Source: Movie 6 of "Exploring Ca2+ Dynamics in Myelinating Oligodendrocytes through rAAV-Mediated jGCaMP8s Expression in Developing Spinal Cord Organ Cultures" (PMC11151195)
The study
The authors build a viral vector that puts the calcium sensor jGCaMP8s under the myelin basic protein promoter, to target myelinating oligodendrocytes, and use it to film calcium in cultured rat oligodendrocytes and in mouse embryonic spinal cord slices kept in culture.

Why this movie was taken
It is the tetrodotoxin (TTX) member of a pair with Movie 5 (no drug), in slices at day 21 in vitro. The two share one caption, so the TTX assignment rests on the movie number. TTX (1 µM) blocks voltage-gated sodium channels and so neuronal action potentials; it was perfused for 20 min before recording, at room temperature. Single greyscale panel, widefield camera, 40× objective; brighter means more sensor signal, from higher calcium or more sensor. The stated field for these recordings is 680 × 680 µm. No clock or scale bar is visible in the frames seen; the frame interval is not stated for this file, and many frames are repeats.

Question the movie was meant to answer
What calcium activity, if any, do oligodendrocytes and their processes show at this age when action potentials are blocked?

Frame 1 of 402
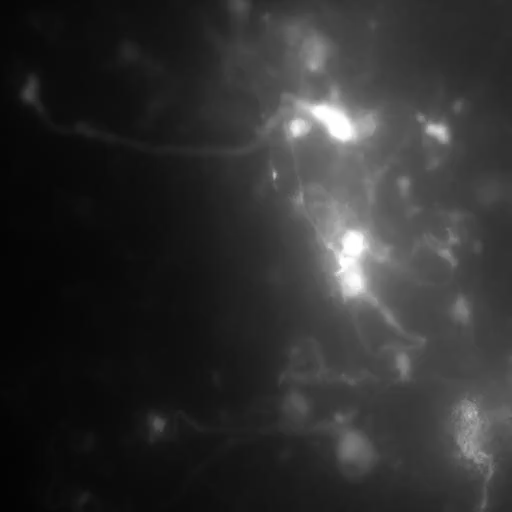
Oligodendrocytes in a cultured embryonic mouse spinal cord slice are reporting their calcium through jGCaMP8s, expressed under the myelin basic protein promoter, which favours cells making myelin. Each such cell has a soma and processes that follow axons and can wrap them into sheaths. From other work, calcium enters these cells through membrane channels or leaves internal stores, driven by transmitters, ATP or potassium released by active axons, or by the cell's own machinery, and calcium signalling helps sheaths extend to normal length (PMC10767123). With TTX blocking sodium-channel action potentials, the experiment asks what signalling remains; spike-independent vesicle release and glial sources are still possible.

At the outset, sensor-bearing cells are sparse: a tight cluster of very bright somata sends a tapered process away that bends at its end. Another cell, bright enough to saturate the recording, lies beside a small round soma and a smooth process that runs about 380 µm to a small bright body at its far end. That is long enough to be following an axon, though whether it is a sheath, or several in a row, is unproven. Dimmer, blurred bodies probably lie out of focus. One cell beyond the bent end has a grainy body and a ragged tail, perhaps vesiculated membrane or a stressed cell. Brightness here cannot separate high resting calcium from strong expression; only changes over time can.

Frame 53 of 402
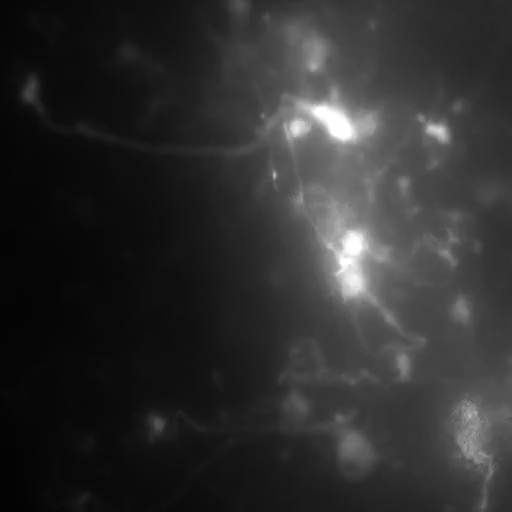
With action potentials presumably blocked, one fine oligodendrocyte process is generating a local calcium rise. The thin strand between the upper bright cell and the soma cluster is barely visible at its upper end at first. That end then brightens late in the interval, beside the small round soma, and by now the signal extends further down the strand. The lower strand shows no matching increase and the strand does not shift, so this looks like a compartment-restricted calcium signal rather than a cell-wide one or a focus change. Probable sources are local channel entry or release from internal stores; spike-independent transmitter release could also trigger it. A bead on the tapered process and a tiny spot near the top of the strand also gain signal in the same stretch, so small domains are active at several sites.

The larger bodies go the other way. Both cluster somata, the small round soma and the tapered process on either side of its bead dim gradually, and the large round soma below loses about a tenth of its signal early on. Other dim cells hold their level over the same frames, which uniform bleaching would not produce, so calcium in these cells is probably settling from an earlier elevation. The long smooth process stays steady.

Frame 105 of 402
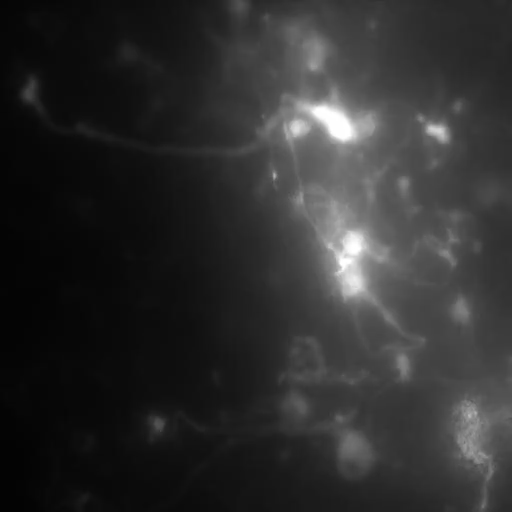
A second, separate process is now raising its calcium. The looped process below the soma cluster brightens from a faint arch to a clear outline between about frames 70 and 92, roughly doubling its contrast with the tissue inside it. The stretch of beaded strand directly under the loop follows a little later, while the strand's farther part fades. The rise therefore takes in the loop and its base but not the whole strand. The loop keeps its shape and its neighbours do not sharpen with it, so a local calcium rise is likelier than refocusing, though slight drift in depth cannot be excluded for so faint a process.

Such a climb that then holds suggests sustained entry or store release matched by removal through pumps, rather than a brief spike-like transient; this is inference. The fine upper strand peaks early in the interval and has only begun to fall, so its signal is prolonged too.

The cluster somata, the small round soma and the tapered process keep dimming, and the bead on that process has lost its extra signal, consistent with calcium being cleared or spreading along it. Opposite trends in nearby structures argue against bleaching alone and suggest local control that persists without action potentials, if TTX is working as intended.

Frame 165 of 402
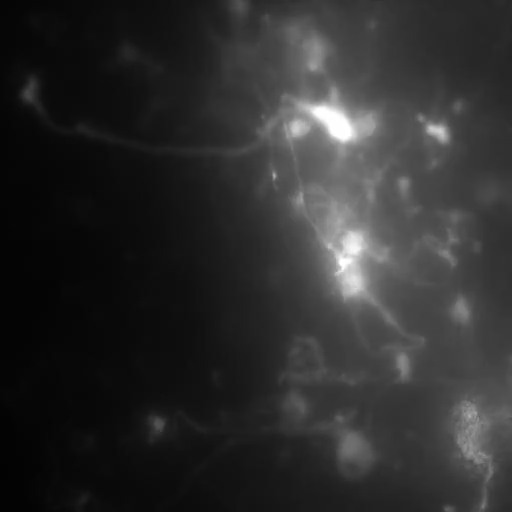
A new calcium rise appears in a structure cut off by the edge of the field, beside the tip of the grainy cell's ragged tail. It is hardly visible at first, brightens from about frame 145, is clear by about frame 160 and then holds. The ragged tail beside it barely changes, so this is a separate compartment or cell, and its owner is out of view. A short process just beneath the upper bright cell also begins to gain signal late in the interval. Both start while the rest of the network is quiet, and nothing spreads from cell to cell.

The earlier process signals now part ways. The loop below the soma cluster nearly holds its level, as if entry or release were roughly balanced by pumping, while the fine upper strand gives up its rise and returns to about its starting brightness at its upper end.

Both cluster somata and the small round soma continue the decline they began at the outset, and the beaded strand at the loop's base fades. Bleaching may contribute, but blurred dim cells elsewhere keep their signal, so slow calcium clearance probably accounts for much of it. The long smooth process keeps its shape and shows no travelling signal. If TTX is working, new events can still begin without action potentials.

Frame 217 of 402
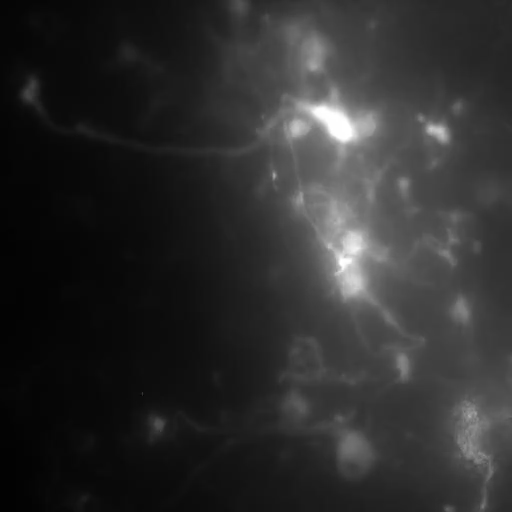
The signal now shifts to compartments around the upper bright cell and above the soma cluster. A diffuse, veil-like region beside the fine strand, just above the cluster, gains sensor signal through the interval and keeps it, while the cluster somata next to it continue to dim. This is probably a calcium rise in out-of-focus processes or membrane belonging to this cluster or a neighbour; widefield blur hides which cell owns it. The short process beneath the upper bright cell also climbs to a plateau, and that cell's saturated body and its flank grow slightly brighter. Its saturation hides how large the cell's own rise is, but the direction is opposite to that of the cluster.

The structure at the field's edge beside the ragged tail holds its raised signal, so that event is a prolonged plateau like the earlier ones. The fine upper strand has settled near its starting level.

The cluster somata, the small round soma, the tapered process and its bent end dim further. No wave joins these regions, and the long smooth process stays steady. Under presumed TTX, activity therefore remains slow, local and unsynchronised, with compartments changing at different times.

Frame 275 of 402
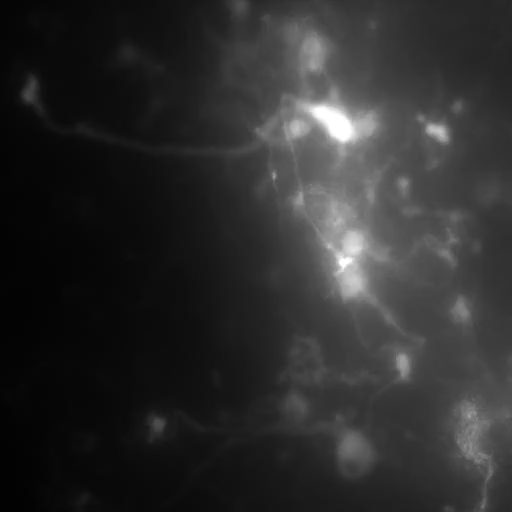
Several cells now begin slow calcium rises in the same stretch. The small cell beside the bent end of the tapered process steps up from about frame 230, gaining roughly 40% over its surroundings by frame 245, and then holds. Its fine, curved process, reaching down toward the large round soma, emerges over the same frames, so soma and process probably share one sustained rise; no front is seen travelling between them. The blurred cell above the upper bright cell climbs steadily throughout, and the branched region where the long smooth process meets the upper bright cell also gains signal. The small body at the far end of the smooth process brightens briefly and modestly, without any visible signal along the process itself.

The structure at the field's edge beside the ragged tail loses much of its raised signal, so that local rise proves reversible, lasting roughly a hundred frames.

Fine texture in the strand, veil and loop changes abruptly midway, in one frame across the whole field; that is a recording artefact and says nothing about calcium or focus. The cells keep their positions. Slow focus drift may still affect the faintest processes, but it would not make single bodies rise and recover at separate times. The cluster somata keep dimming, and no intercellular wave appears.

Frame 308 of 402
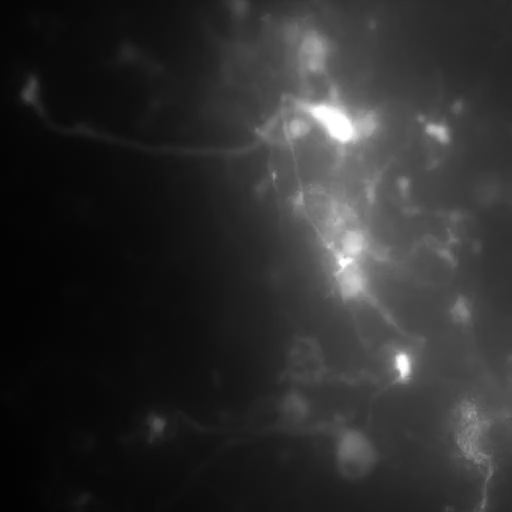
The small cell beside the bent end of the tapered process now produces the clearest calcium event so far. Its soma leaves its plateau at about frame 280, passes the midpoint of its climb near frame 296 and is intensely bright by the end, at roughly three times its original signal over the surroundings, a minimum because the brightest part saturates. The first stretch of its descending process brightens too. The cell keeps its outline and position while the soma cluster, the large round soma and the grainy cell show no matching rise, so a focus change explains this poorly.

A soma-wide rise in a cell already partly elevated suggests that entry or store release has built up to a second, stronger phase, perhaps amplified by calcium-induced release. The farther process gains little, and the modest brightening of the nearby bent end is probably glare from the soma. The blurred cell above the upper bright cell finishes its slower rise over the same frames, but it is far away and started earlier, so I see no evidence of spread between cells. If TTX is working, action potentials are not needed for this signal; an intrinsic trigger, ATP or spike-independent transmitter release is possible. Sensor brightness cannot distinguish normal signalling from calcium overload in a stressed cell; recovery would favour the former.

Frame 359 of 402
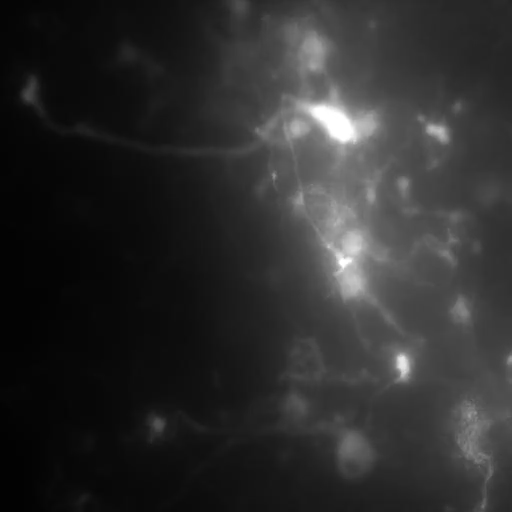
The small cell is beginning to recover. Its soma stays at its peak until about frame 335, then dims gradually until uneven internal signal shows again, and its descending process fades with it. Calcium removal by pumps and exchangers now probably outpaces entry or release. This partial fall makes irreversible overload less likely, though the soma is still well above its earlier level. Because the peak is saturated, the true decline may have started sooner than it appears.

Another structure, cut off by the edge of the field on the grainy cell's side, starts to brighten at about frame 310, while the small cell is still at its peak, and rises in steps with a small dip before climbing again. The slice does not shift sideways, so a second local calcium rise is plausible, but its owner is out of view. Nothing bright crosses the gap between the two, so this close succession does not show communication; a diffusible signal below detection cannot be excluded.

The upper bright cell's saturated area grows, so its calcium is probably rising too, while the veil starts to lose its extra signal. The blurred cell above the bright cell holds its raised level. Presumed TTX has not abolished somatic signalling.

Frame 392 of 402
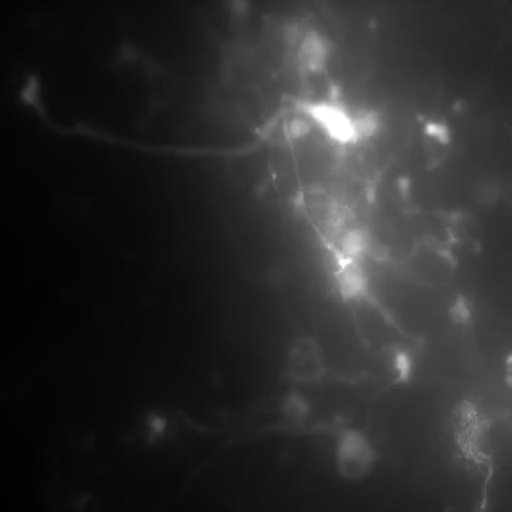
The small cell continues to clear its calcium, so the event now looks like a slow, reversible somatic transient, not a lasting overload. Its soma dims steadily across the interval, with no second rise, and the first stretch of its descending process weakens too. The soma is still above its pre-event plateau at the end, so recovery is incomplete; pumps and exchangers are probably working against lingering entry or store release.

Two further rises begin near the upper bright cell. The compact bright cell on its far side starts to brighten in one lobe at about frame 374 and is still climbing. The short stub projecting from the upper bright cell brightens between about frames 378 and 388 and then levels off. Neither structure moves or sharpens, so local calcium entry or store release is likelier than refocusing. Their near coincidence could reflect a shared trigger, but no signal is seen passing between them and chance is equally possible.

The structure at the field's edge, on the grainy cell's side, gains signal as the small soma falls: its first lobe reaches a plateau while a second lobe catches up, consistent with calcium rising later in another part of the same cell or in a neighbour. Under presumed TTX, activity remains asynchronous, with no visible wave linking cells.

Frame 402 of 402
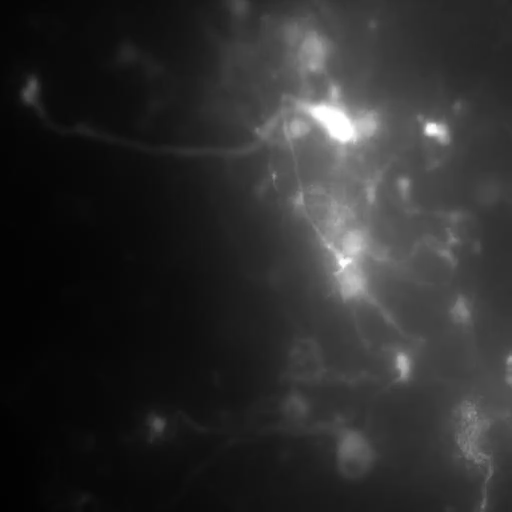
The compact cell on the far side of the upper soma continues a local calcium rise, strongest in the lobe nearer that soma. This lobe brightens steadily to the last frame, while the cell's other lobe gains about a third as much, some of which may be glare. Neighbouring bodies and fine processes keep their sharpness and position, so refocusing is unlikely. Entry or store release is probably outpacing removal in one part of the cell, though blur prevents me from telling whether the lobe is soma or a thick process.

The small body at the far end of the long smooth process also brightens in these last frames, for the second time in the recording, while the process between it and the upper bright cell stays unchanged. A calcium rise confined to that body fits better than a signal conducted along the process.

The small cell that fired earlier fades only slightly and ends still elevated, so its full recovery is not recorded. The structure at the field's edge and the stub on the upper bright cell hold their signal.

Presumed TTX has therefore left slow, asynchronous activity, clearest in the small cell. These frames alone cannot say how much activity spikes normally add.

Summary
Oligodendrocytes raise calcium by membrane entry or store release and lower it with pumps and exchangers; jGCaMP8s reports the balance. No clock is available, so times are frame numbers. The cluster somata and the small round soma start high and decline through the whole recording, by roughly a third to a half of their signal over the surroundings; other cells stay flat, so bleaching alone does not explain it. Against that decline, rises begin at separate sites: the fine strand (peaking near 60), the loop (70–92), a structure by the ragged tail (145–160, fading by 275), the veil (165–217, fading after 308) and the blurred cell above the upper bright cell (217–310, then held). The clearest event is in the small cell: a first step at 230–245, a strong rise at 280–310, a plateau to about 335 and then an incomplete decline. A structure at the field's edge rises from about 310, a stub on the upper bright cell at 378–388, the compact cell's lobe from about 374 to the end, and the body at the far end of the smooth process after 392. The smooth process shows no travelling signal, and no wave links cells.

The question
Largely answered for this field. If TTX was present and effective, oligodendrocyte-lineage cells at this age still produce sparse, slow, unsynchronised calcium rises in somata and processes. The small cell (230–402) is the strongest case, the compact cell's lobe (374–402) the next; the tail-side structure (145–275) is the best complete rise and fall, though its owner is out of view. The faint process signals (frames 40–105) are less certain. The drug-free recording (Movie 5) shows the same field, slightly shifted, and a similar number of sites gain signal in it, so TTX does not obviously reduce their number here. What differs is which cells change. Without drug the small round soma rises about fourfold over its surroundings and the upper cluster soma rises until it saturates, while the small cell stays flat; under TTX the two somata fall and the small cell fires. One field recorded once each way cannot separate a drug effect from slow spontaneous change, and neither movie verifies the block or identifies the trigger. Other work finds spontaneous local transients in cultured oligodendrocytes, built from store release and store-operated entry (PMC7438061), and calls the dependence of mouse sheath transients on neuronal activity debated (PMC10767123).

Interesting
The somata that climb in the drug-free recording start this one near the level where they ended it, then decline. Spike-driven input may hold their calcium up, or a slow spontaneous cycle may simply have passed its peak, with some bleaching. Confidence in the change is high, in the cause low. Washing TTX out and imaging the same cells again, with untreated time controls, would separate these.

The small cell's rise came in two phases and reached its proximal process but barely its farther part. A first, partial elevation may have primed store release for the second. Calcium may be restricted by buffering or by where channels and stores lie. I am confident of the two phases, less of the restriction, since a thin process is dim. Confocal line scans, with store depletion or calcium-free medium, would test this.

The compact structure where the fine strand meets the soma cluster stays bright while the adjacent somata dim, and in the drug-free recording the same spot brightens progressively. It may be a process base or separate small cell holding calcium high. Confidence is low to moderate, since it is partly saturated and overlaps the somata. A calcium-insensitive co-expressed marker with z-stacks would test this, and membrane labelling would identify its owner.

